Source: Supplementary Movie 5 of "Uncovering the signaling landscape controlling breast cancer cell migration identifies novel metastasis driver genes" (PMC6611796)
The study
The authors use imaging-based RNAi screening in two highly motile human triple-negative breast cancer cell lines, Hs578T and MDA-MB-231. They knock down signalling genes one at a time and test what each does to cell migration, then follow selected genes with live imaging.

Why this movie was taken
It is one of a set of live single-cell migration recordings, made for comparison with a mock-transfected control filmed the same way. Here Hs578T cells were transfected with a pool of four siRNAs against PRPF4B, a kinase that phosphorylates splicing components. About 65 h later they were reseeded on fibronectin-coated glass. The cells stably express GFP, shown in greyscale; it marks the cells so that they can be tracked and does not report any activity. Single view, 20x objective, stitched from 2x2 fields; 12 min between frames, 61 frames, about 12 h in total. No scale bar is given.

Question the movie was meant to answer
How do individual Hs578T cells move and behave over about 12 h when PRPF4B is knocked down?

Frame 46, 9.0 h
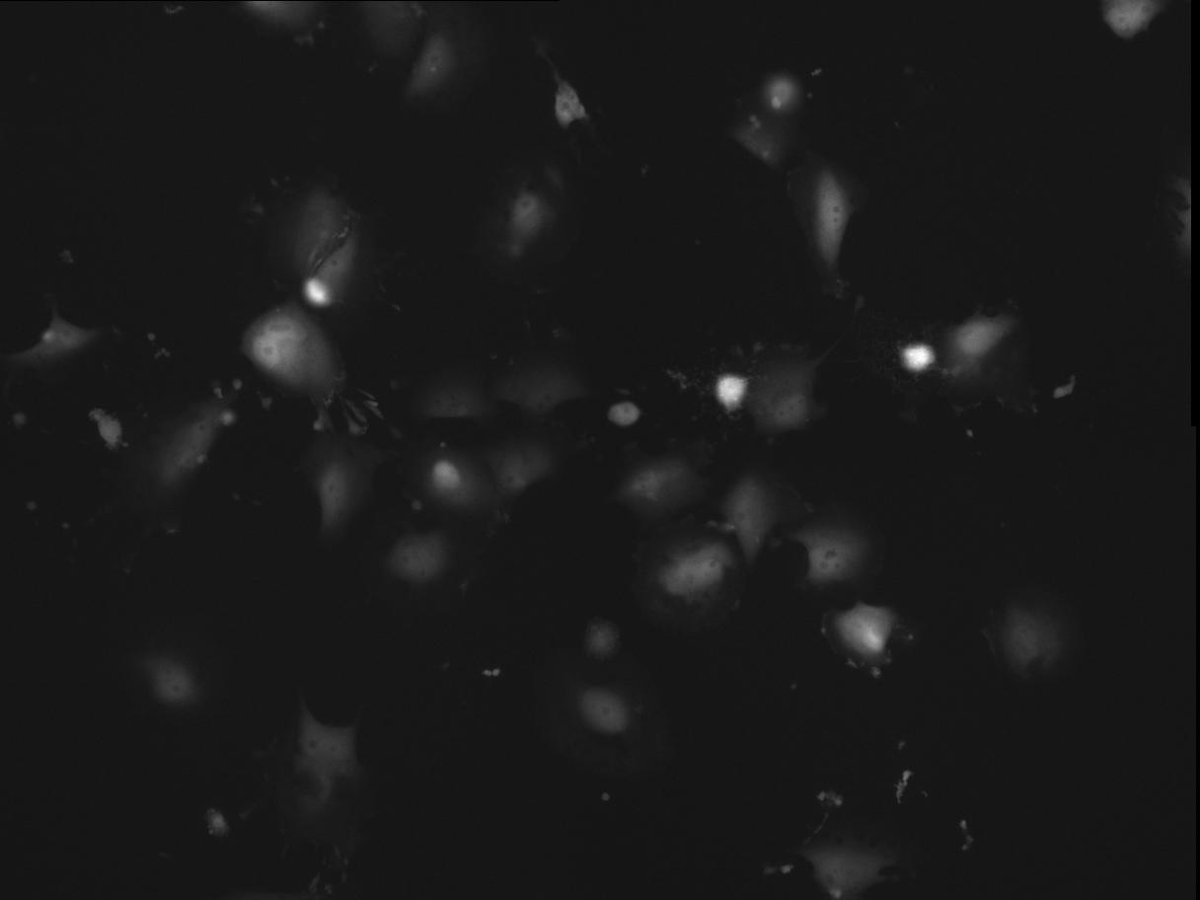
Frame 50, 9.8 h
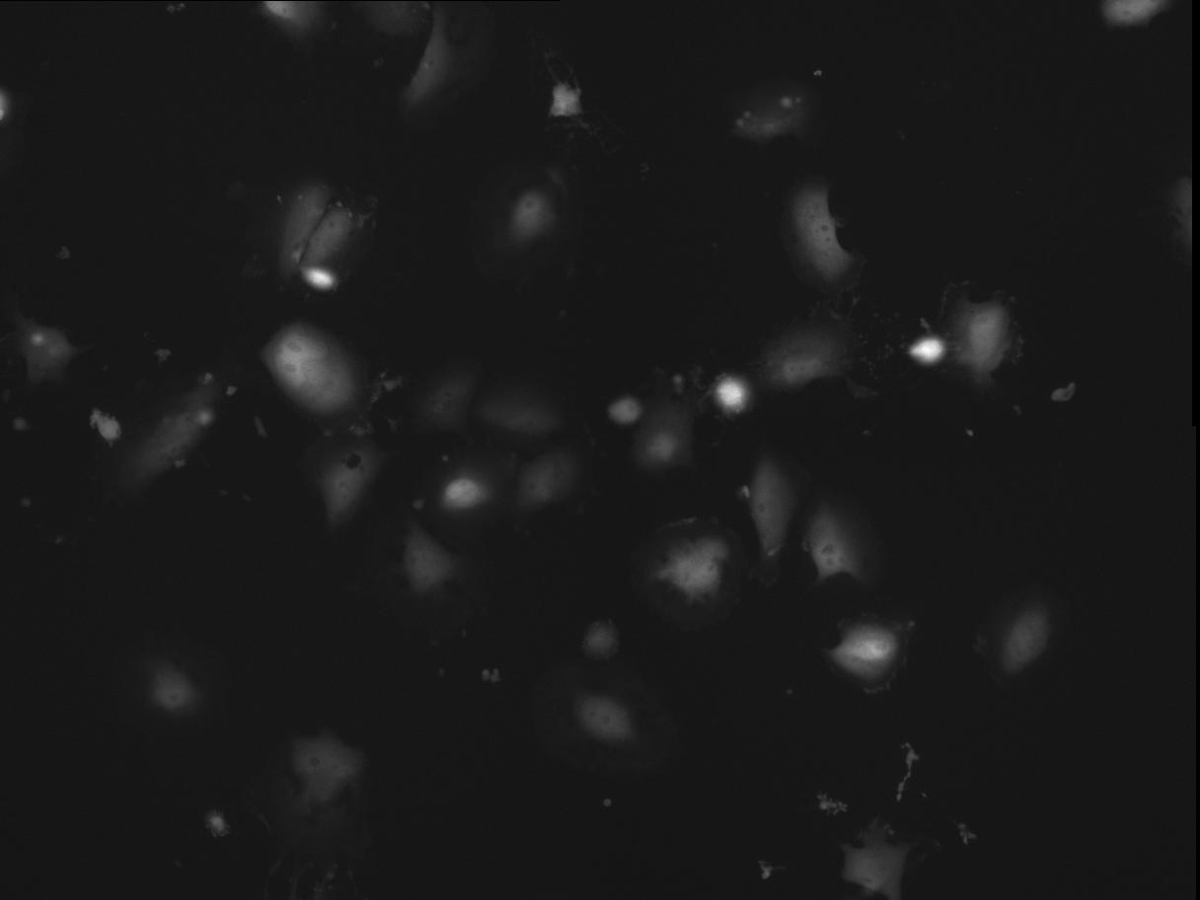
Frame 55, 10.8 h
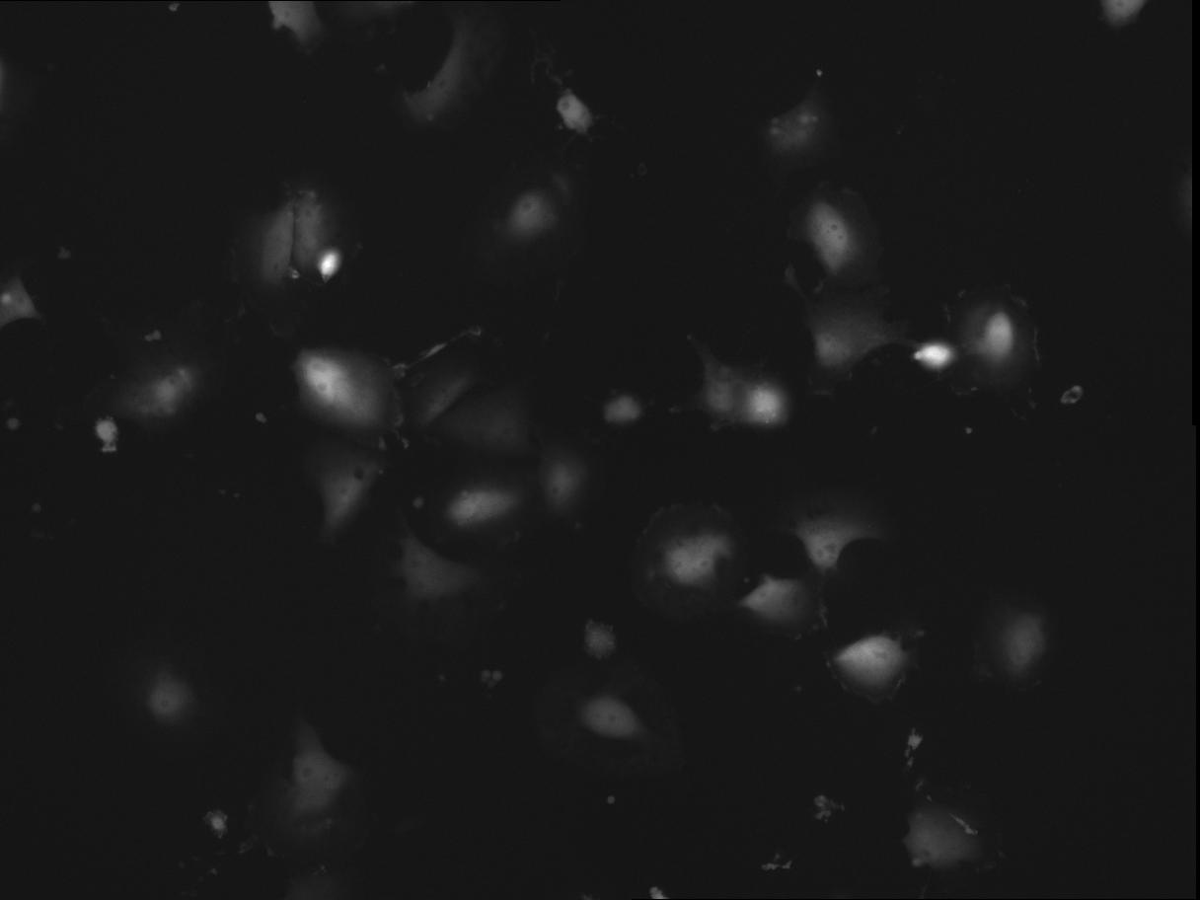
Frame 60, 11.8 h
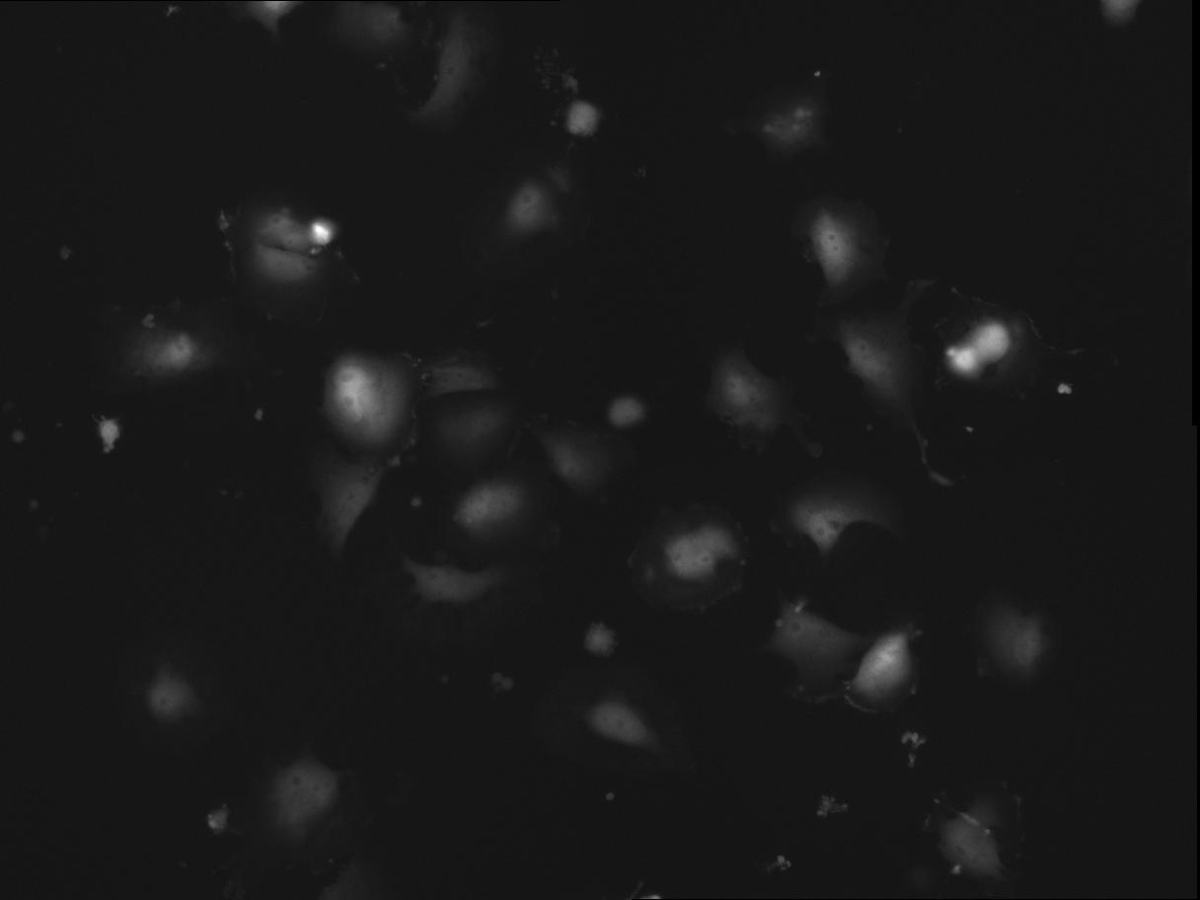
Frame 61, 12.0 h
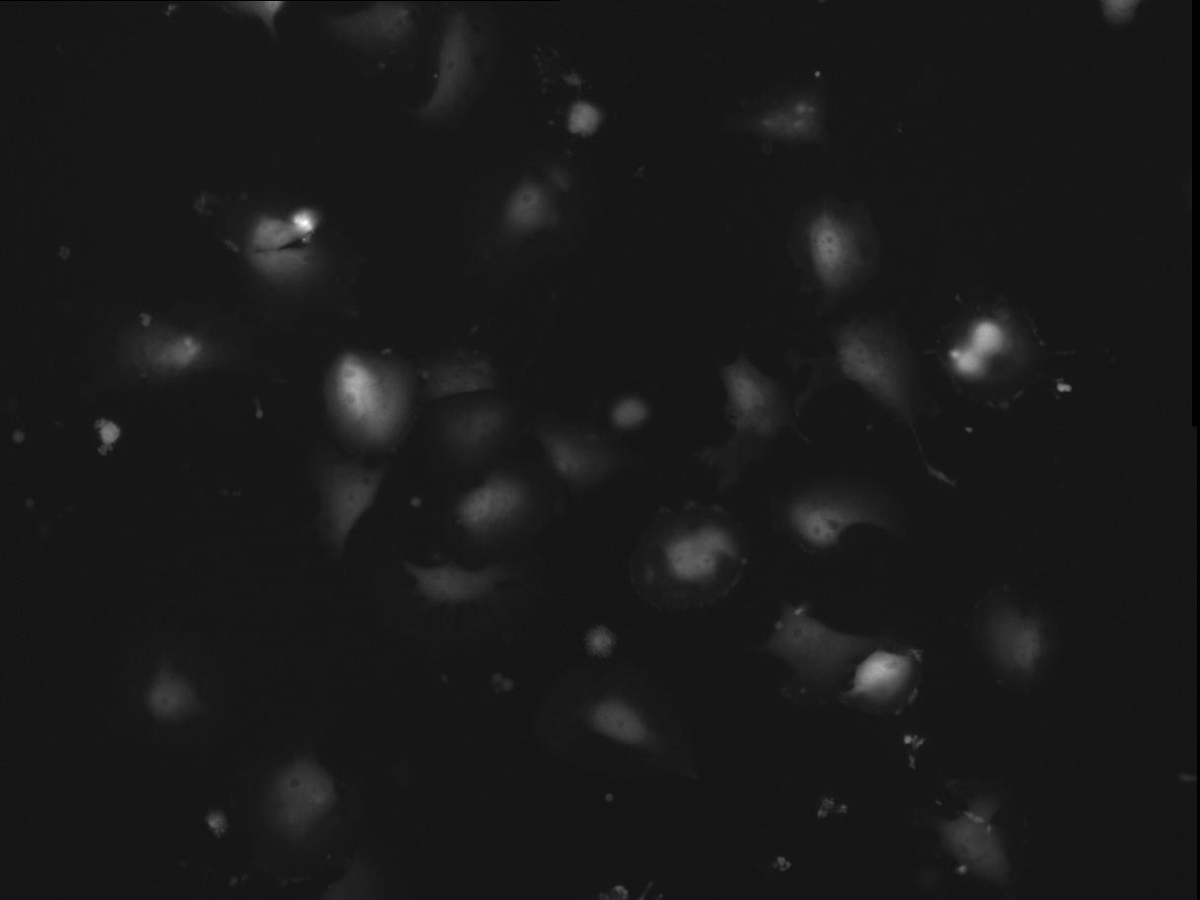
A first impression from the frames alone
A collapsed round cell joins its neighbour and their GFP brightness evens out. Frames: at 10.6-10.8 h the round cell is far brighter than the separate oval cell. The oval cell then compacts and brightens, the bodies touch by 11.6 h, and at 11.8-12.0 h they form a two-lobed body of similar brightness inside one thin circular margin. Since they were separate before, this is not a division. Inference: engulfment, entosis, cytoplasmic mixing by fusion, or simple overlap with compaction. Fusion or cell-in-cell formation would be notable; overlap with a focus change is the dull alternative. The movie ends before the outcome.

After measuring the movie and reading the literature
Shrunken cell touches neighbour; fluorescence transfer not shown
A shrunken, possibly dying cell ends up against its neighbour and the two look equally bright, but measurements do not show a clear transfer of fluorescence, so crowding, change of shape and blur, perhaps with early leakage, explain it better than fusion.

First, what cannot be tested. Whether one cell lies over, inside or fused with the other needs two colours, a membrane marker, z-stacks or later frames. None exist; the finding is one pair in one movie.

What is seen. A spread Hs578T cell collapses between 6.0 and 6.2 h and stays a compact ball with retraction fibres for about 5.5 h. In the last hour its neighbour compacts and meets it, and by 12.0 h they form a two-lobed object with peaks of 158 and 169. The first reader's description is right.

Does GFP pass between them? Not shown. At the wide threshold the neighbour carries 146-152k before contact (f54-56) and 141k at the end; the ball goes from 104-112k to 96k; the pair sum is flat to f60 and 7% lower at f61. Against this, at the tighter threshold the neighbour rises from 102k to 120k between f57 and f61 while the ball falls from 103k to 86k. That resembles transfer, but the neighbour already had 123k at f54, compaction pushes edge pixels over a tight threshold, and the dividing line shifts. With 10-15% scatter, a small transfer would escape. Peak brightness itself is a poor guide: when this ball first collapsed its maximum doubled at constant integral. Saturation and bleaching do not explain the match.

Precedents, one each. At the start of this movie another ball and cell also looked evened out at 2.0-2.2 h; their total then fell from 367k to about 160k, what the neighbour had alone, leaving a fading ghost. That GFP left the pair, by leakage or detachment. In mock, one ball lost about 80% of its signal in a single step, so such loss does not need PRPF4B knockdown. Neighbours' gain was not measured in mock.

Best reading, about 80%: contact or overlap without transfer, with blur and compaction, possibly with early leakage (about 50%, resting mainly on one frame). That the ball is dying is inferred: the two rounded cells followed elsewhere divided within a few frames, this one did not. Engulfment 12-15%, fusion about 5%.

The paper. The text passages, Fig. 3, Supplementary Fig. 20 and the peer review file concern speed, proliferation and viability; this contact was not found. Other figures were not viewed. The nearest opened paper, PMC6695441, shows live cells engulfing necrotic ones with the evidence missing here; entosis and Hs578T fusion are also in print.

Worth: low. The observation is real, the notable interpretation is not supported.

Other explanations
1. Overlap and compaction with both cells intact, no leakage: fits the conserved sum to f60. About 40%, part of the 80%.
2. Engulfment of the round cell, or entosis: a thin margin lies around both at f61. No vacuole or crescent nucleus is seen and the ball sits at the edge; a lamella beneath an overlying ball looks the same. About 12-15%. Test (z-stack, two colours) cannot be run.
3. Fusion with cytoplasmic mixing: for, the apparent exchange at the tight threshold and the conserved pair sum. Against, no gain over f54-56 and a persistent saddle. Equal starting concentrations or a transfer below 10-15% would escape. About 5%.
4. Division: excluded for this pair, which is two separate cells in f30-57.
5. Mitotic arrest as the reason for the rounding: about 15-20%, no DNA marker, untestable, and it does not explain the brightness match.
6. Focus step, saturation or splice: not supported by; a local change of height of the ball is likely and is part of the best reading.

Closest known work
Nearest opened: PMC6695441 (passages): live cells engulf necrotic cells of the same line, with two colours and z-stacks. Same: compact dead or dying cell at a live one. Differs: uptake shown there, not here.
PMC5505699 (opened, passages): rounded mitotic cells enter adherent neighbours by entosis, constitutively in some cancer lines. Differs: internalisation shown there.
PMC3646822 (opened, passages): hybrid lines from spontaneous fusion of Hs578T with breast epithelial cells. Same line; heterotypic clones; here no transfer shown.
PMC6406489, PMC8198754 (abstracts): breast cancer/MSC fusion, under 0.5% in vivo in the former. PMC3409234 (abstract): engulfment of neighbours.
Left as new: nothing established; only the untested link to PRPF4B knockdown, from one event.

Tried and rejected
Region totals rise because a third cell enters; replaced by marker watershed. In the early pair the watershed split fails from f8, so only the pair total is used. The list of ended ball tracks is too noisy for rates; one siITGB1 candidate was an ordinary division. Two other balls in the main movie drop at f55-56 and f36-37, but the remaining disc signal (about 55k and 50k) may belong to neighbours, and the second was not viewed closely, so neither is counted as evidence. No rate difference between knockdown and mock is claimed. Searches on E-cadherin/entosis in Hs578T and GFP loss at death gave nothing on point. No calls remained for further tests.

